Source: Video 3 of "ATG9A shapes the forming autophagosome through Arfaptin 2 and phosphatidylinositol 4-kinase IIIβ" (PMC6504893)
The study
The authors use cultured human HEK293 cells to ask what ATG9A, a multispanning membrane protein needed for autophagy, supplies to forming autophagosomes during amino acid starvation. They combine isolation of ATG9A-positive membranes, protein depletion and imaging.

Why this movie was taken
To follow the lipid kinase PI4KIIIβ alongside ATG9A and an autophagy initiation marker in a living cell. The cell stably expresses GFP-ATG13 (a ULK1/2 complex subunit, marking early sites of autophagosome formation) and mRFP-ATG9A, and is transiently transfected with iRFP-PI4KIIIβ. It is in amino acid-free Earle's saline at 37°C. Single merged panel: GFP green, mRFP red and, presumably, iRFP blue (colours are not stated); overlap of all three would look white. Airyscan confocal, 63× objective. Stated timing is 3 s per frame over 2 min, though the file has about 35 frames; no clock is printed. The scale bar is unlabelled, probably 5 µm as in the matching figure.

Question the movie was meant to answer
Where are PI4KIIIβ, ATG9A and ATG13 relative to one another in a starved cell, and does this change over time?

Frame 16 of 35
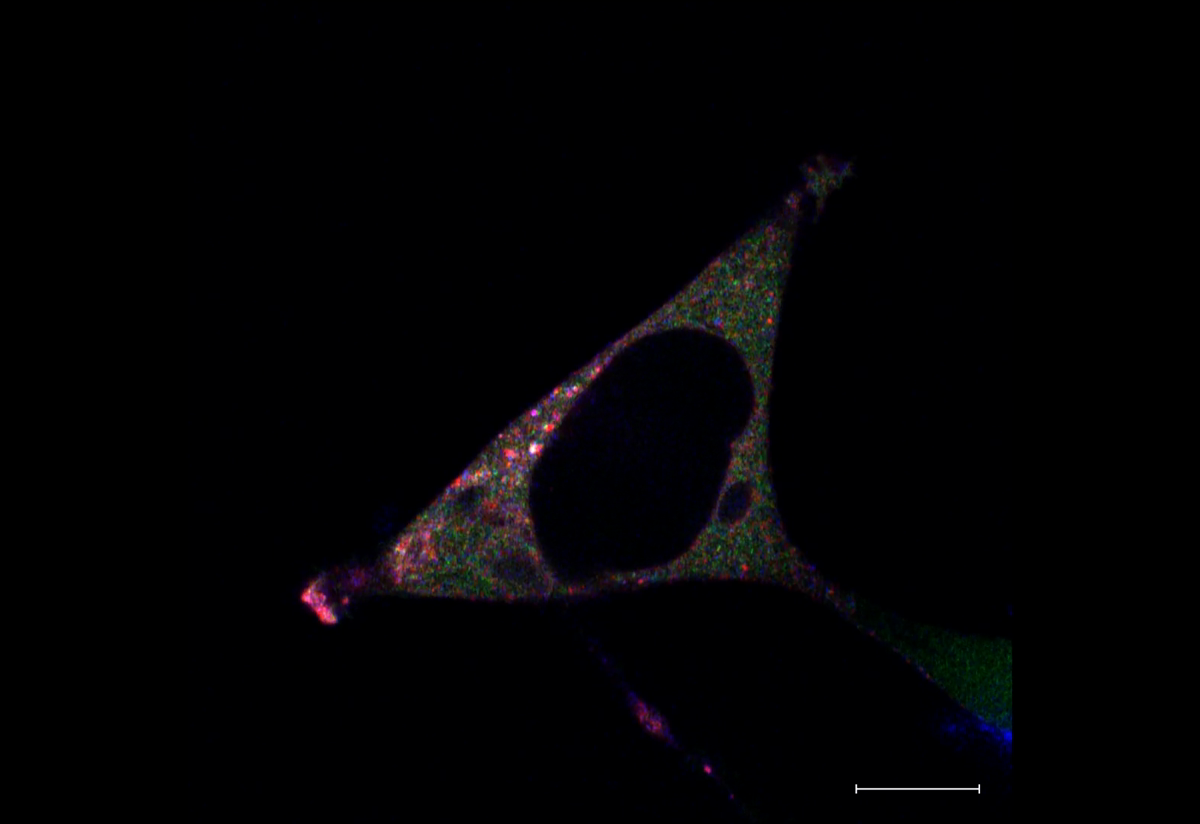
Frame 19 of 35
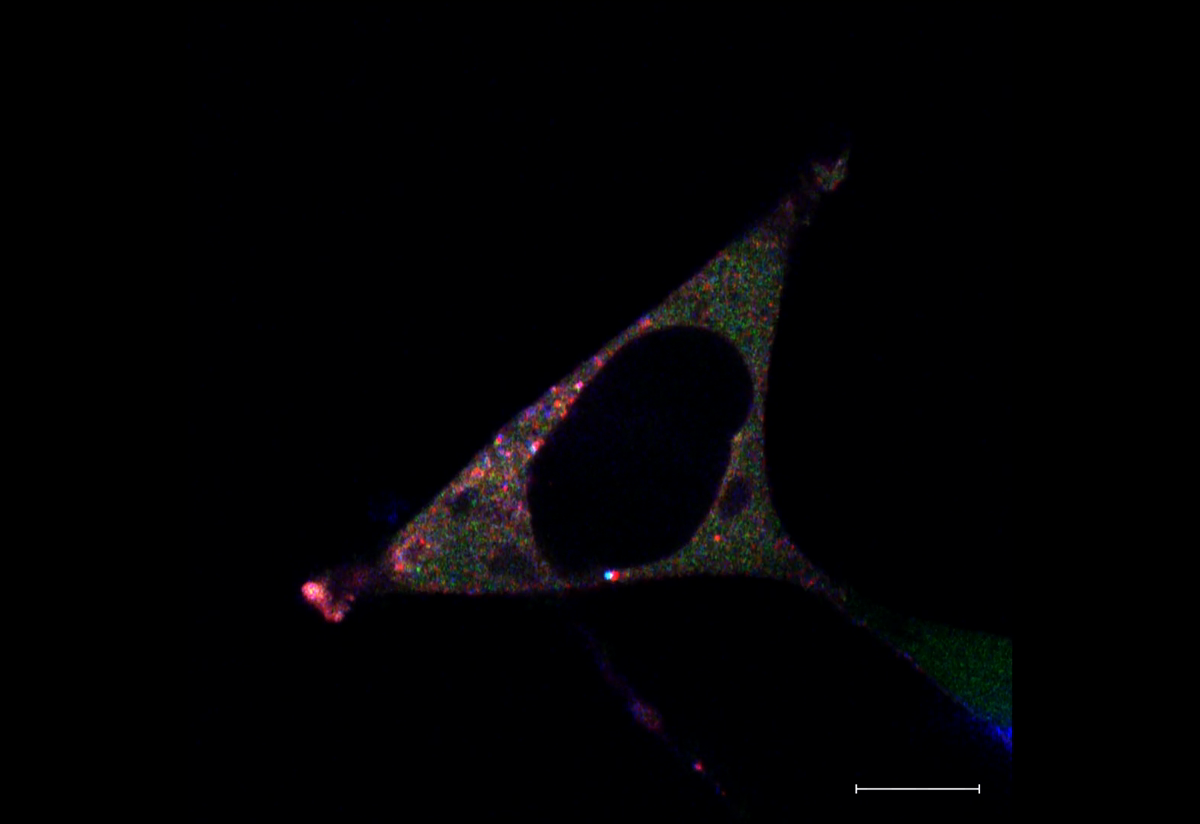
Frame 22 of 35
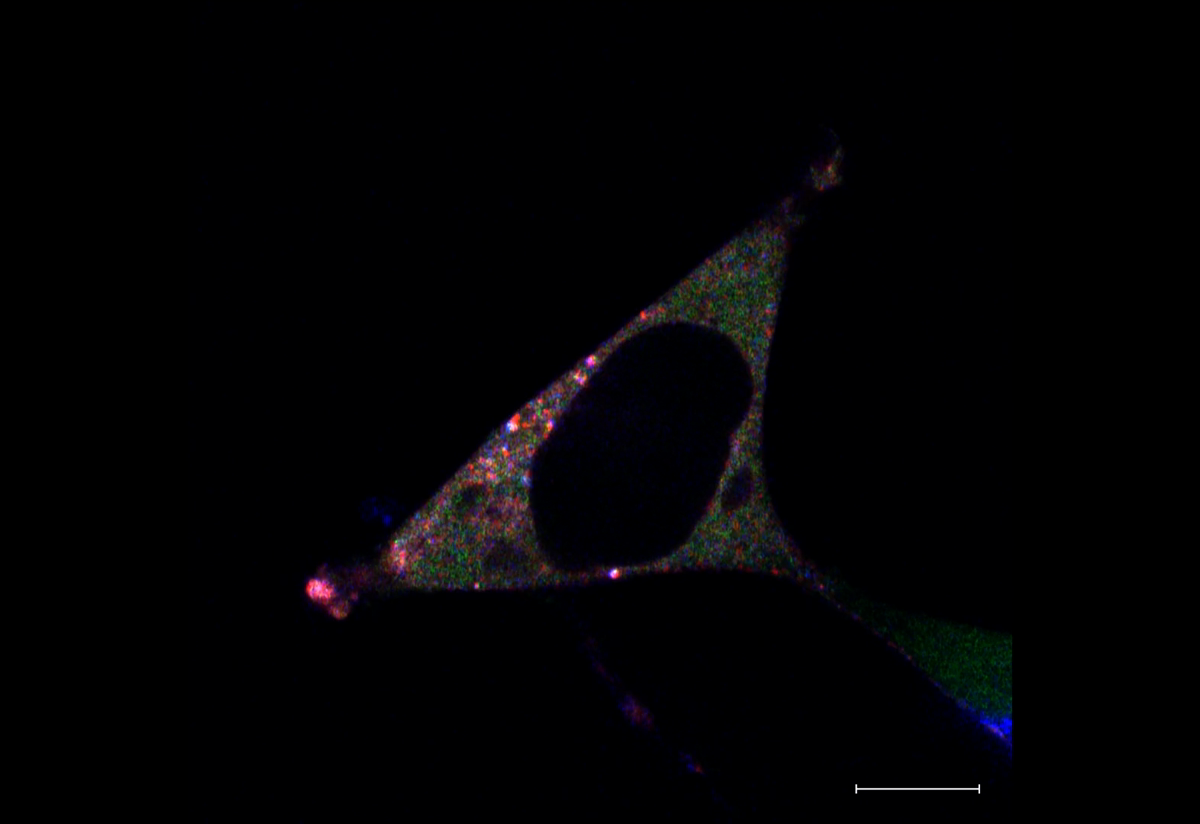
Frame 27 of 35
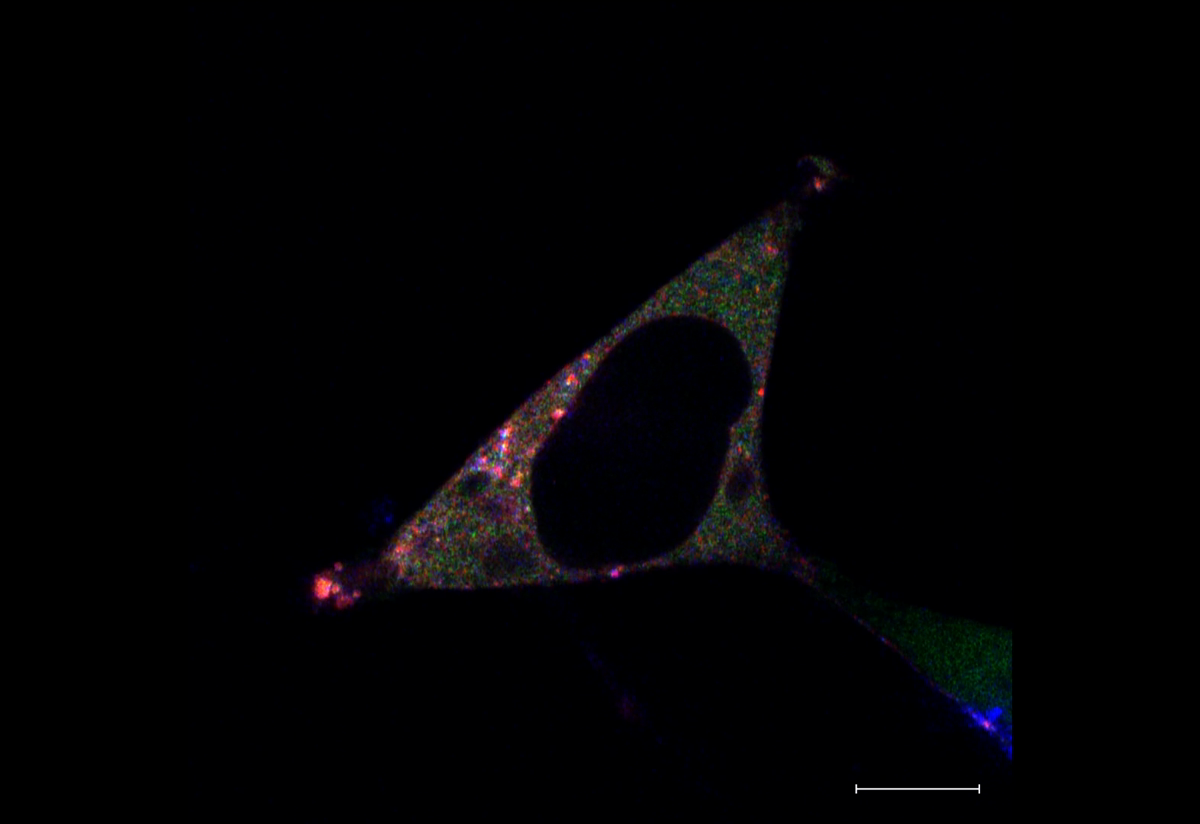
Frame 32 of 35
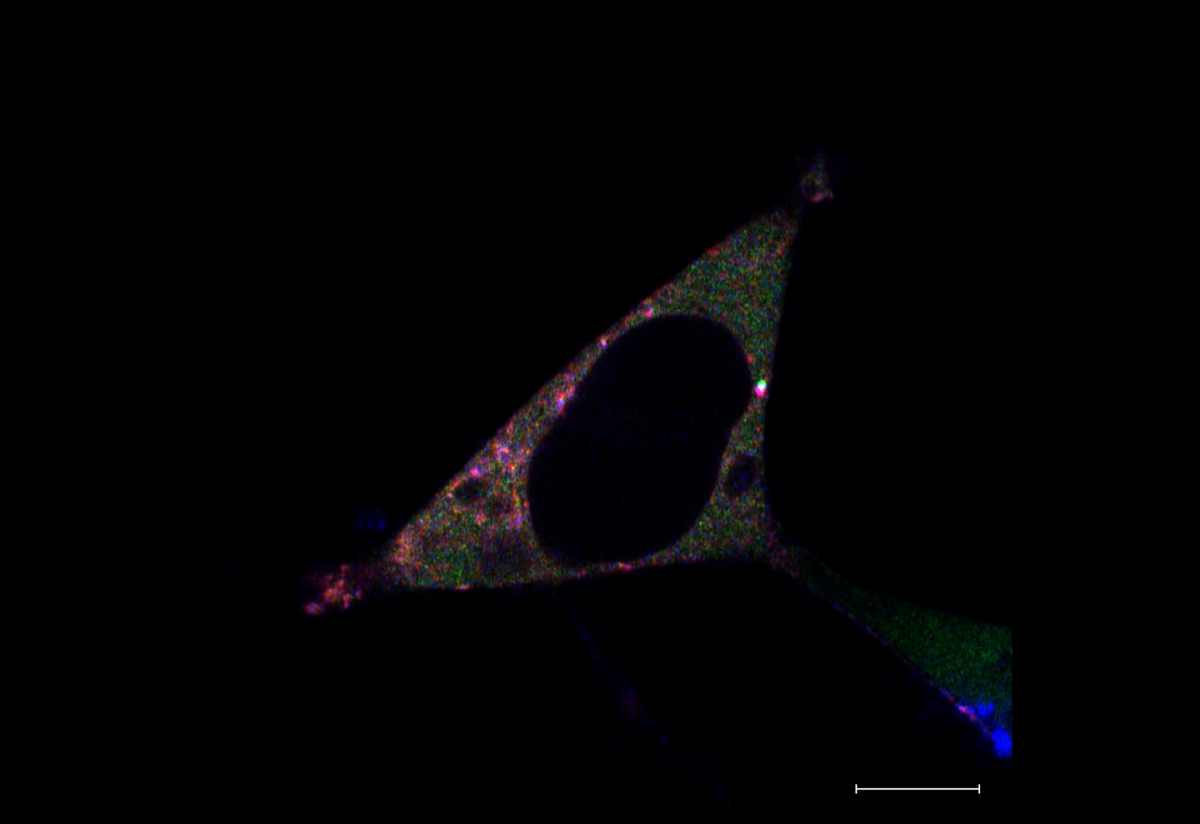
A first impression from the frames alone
ATG13 leaves a lasting ATG9A–PI4KIIIβ spot and returns for one frame. Seen: all three proteins are bright from about frame 19. ATG13 fades between frames 22 and 24 while ATG9A and PI4KIIIβ remain as a mixed spot to about frame 27. ATG13 reappears with PI4KIIIβ in frame 28, and ATG9A and PI4KIIIβ lie side by side in frame 29. Known: ATG13 belongs to the ULK complex and usually builds up for minutes at a productive initiation site. Inference: the ULK complex may sample a kinase-bearing ATG9A membrane reversibly, with the ATG9A–PI4KIIIβ unit as the durable partner. This would be an abortive or probing contact rather than the start of an autophagosome. It is one example, in one optical plane, with overexpressed kinase.

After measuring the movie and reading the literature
Autophagy starter protein fades from a moving spot
In one spot of one starved cell, the ATG13 signal fades far more than its ATG9A and PI4KIIIβ partners for about 14 seconds and then brightens for one frame, but whether ATG13 truly left and came back cannot be told from a single optical plane.

ATG13 is part of the ULK complex that starts autophagosome formation; ATG9A vesicles carry helpers such as PI4KIIIβ. Did ATG13 leave one ATG9A-PI4KIIIβ spot and come back? The decisive tests, a z-stack, simultaneous channels and a later marker such as LC3 or WIPI2, cannot be run on this movie, so the cause stays untested.

What is seen concerns one spot in one cell. In the thin cytoplasm below the nucleus all three signals brighten by frame 19. ATG13 then falls 5- to 7-fold by frames 24-27, while ATG9A and PI4KIIIβ fall about 2-fold, from values clipped in the display. Green stays low while red and blue stay bright in all four frames; only one other of 27 ATG13-positive tracks shows this, for one frame. ATG13 is faint, not clearly absent: 2-3.4 standard deviations above matched positions. In frame 28 it reaches 5.9.

The return is weaker than the fading. It is a single clear frame, and the high-low-high pattern disappears at a stricter cut-off; at a looser one, up to three other ATG9A tracks qualify too. At the cut-offs that isolate this spot it is 1 of 27 tracks here and 0 of 14 in Video 1, where few tracks are long.

The side-by-side colours are probably not separate structures. Positions fit one moving body captured in red, then green, then blue: the shortest order in 2 of 2 mobile spots, and blue resembles the next frame's red in 31 of 34 pairs in the left cytoplasm with this spot excluded. In the top and right cytoplasm it is 16 of 34, so no support there, and Video 1 does not show it. Methods do not state the order.

My best explanation is a transient ATG13 contact on a body that also moves or turns in depth. PI4KIIIβ, then ATG9A, brighten around the return, and the green/red ratio recovers. Against it, ATG9A is still dim in frame 28, red and blue persist in the gap, and channels covary only weakly over all tracks. True rebinding or a second vesicle remain possible.

The paper already reports transient ATG13 contact in this cell, with other spots in Fig. 9C; Figs 2, 6, 10, S3 and S4 show no loss and return. Repeated ATG13 arrivals are known in mitophagy, and those authors had not seen them in starvation. What is new is one unequal fading with one brighter frame. "Abortive" and "probing" are untested.

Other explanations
1. ULK complex truly unbinds and rebinds a lasting ATG9A-PI4KIIIβ membrane (about 15%). For: green is lost with red and blue kept (frames 24-27); the return is on the same path. Against: 1 of 27 ATG13-positive tracks here and 0 of 14 in Video 1; the event vanishes at stricter cut-offs; residual green in the gap; one clear return frame.

2. Another ATG13-bearing vesicle passes in frame 28, or the track changes identity at 23-24 (about 20%). For: red drops abruptly from 345 to 189; many ATG9A vesicles; green in frame 28 is about 2 px above the red-blue line. Against: positions are continuous and the strip is otherwise empty of green peaks.

3. Noise, bleaching or bleed-through (about 10%). For: threshold dependence of the return. Against: z 5.9 in frame 28; whole-cell green falls only from 39 to 36.

4. Fixed channel misalignment for the side-by-side colours. Rejected: the offset reverses between frames 19 and 20.

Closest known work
- PMC6504893 (opened; source). Nearest. Same: transient ATG13 contact with ATG9A-PI4KIIIβ membranes, in this very cell. Differs: no dwell time or return for one spot.
- PMC4987534 (opened, passages). Same: live GFP-ATG13 and ATG9 in starved HEK293 cells; about 85% of endogenous ATG13 puncta overlap ATG9, about half of live particles emerge near ATG9 vesicles; authors suggest ATG9 joins only transiently. Differs: no PI4KIIIβ.
- PMC8143212 (opened, passages). Same: repeated ATG13 arrivals. Differs: in ivermectin mitophagy; authors had not seen such waves in starvation autophagy, which counts against the return here.
- PMC9931213, PMC11062386 (search results only, not opened). ATG9A-ATG13:ATG101 binding.

Left as new: one spot in which ATG13 fades more than ATG9A and PI4KIIIβ for four frames, with one brighter frame after.

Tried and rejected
- Checks (measurements) and 2 (view) covered the wrong region, the lower neurite; discarded.
- Noise as the source of frame 28: unlikely by the strip null, but the return fails the strict 70/120 cut-off.
- Looser 85/100 cut-offs add up to 3 other ATG9A tracks and 2 blue tracks, all outside the strip; not checked singly.
- Whole-cell green bleaching: too small.
- Fixed channel offset: reversed by the data.
- Channel covariation as proof of shared focus: inconclusive, 0.19, 0.24 and 0.01 in Video 3; 0.28, 0.46 and 0.05 in Video 1.
- Capture order elsewhere: 31 of 34 left, 16 of 34 top and right; Video 1 does not show it, 0.16 next against 0.19 same.

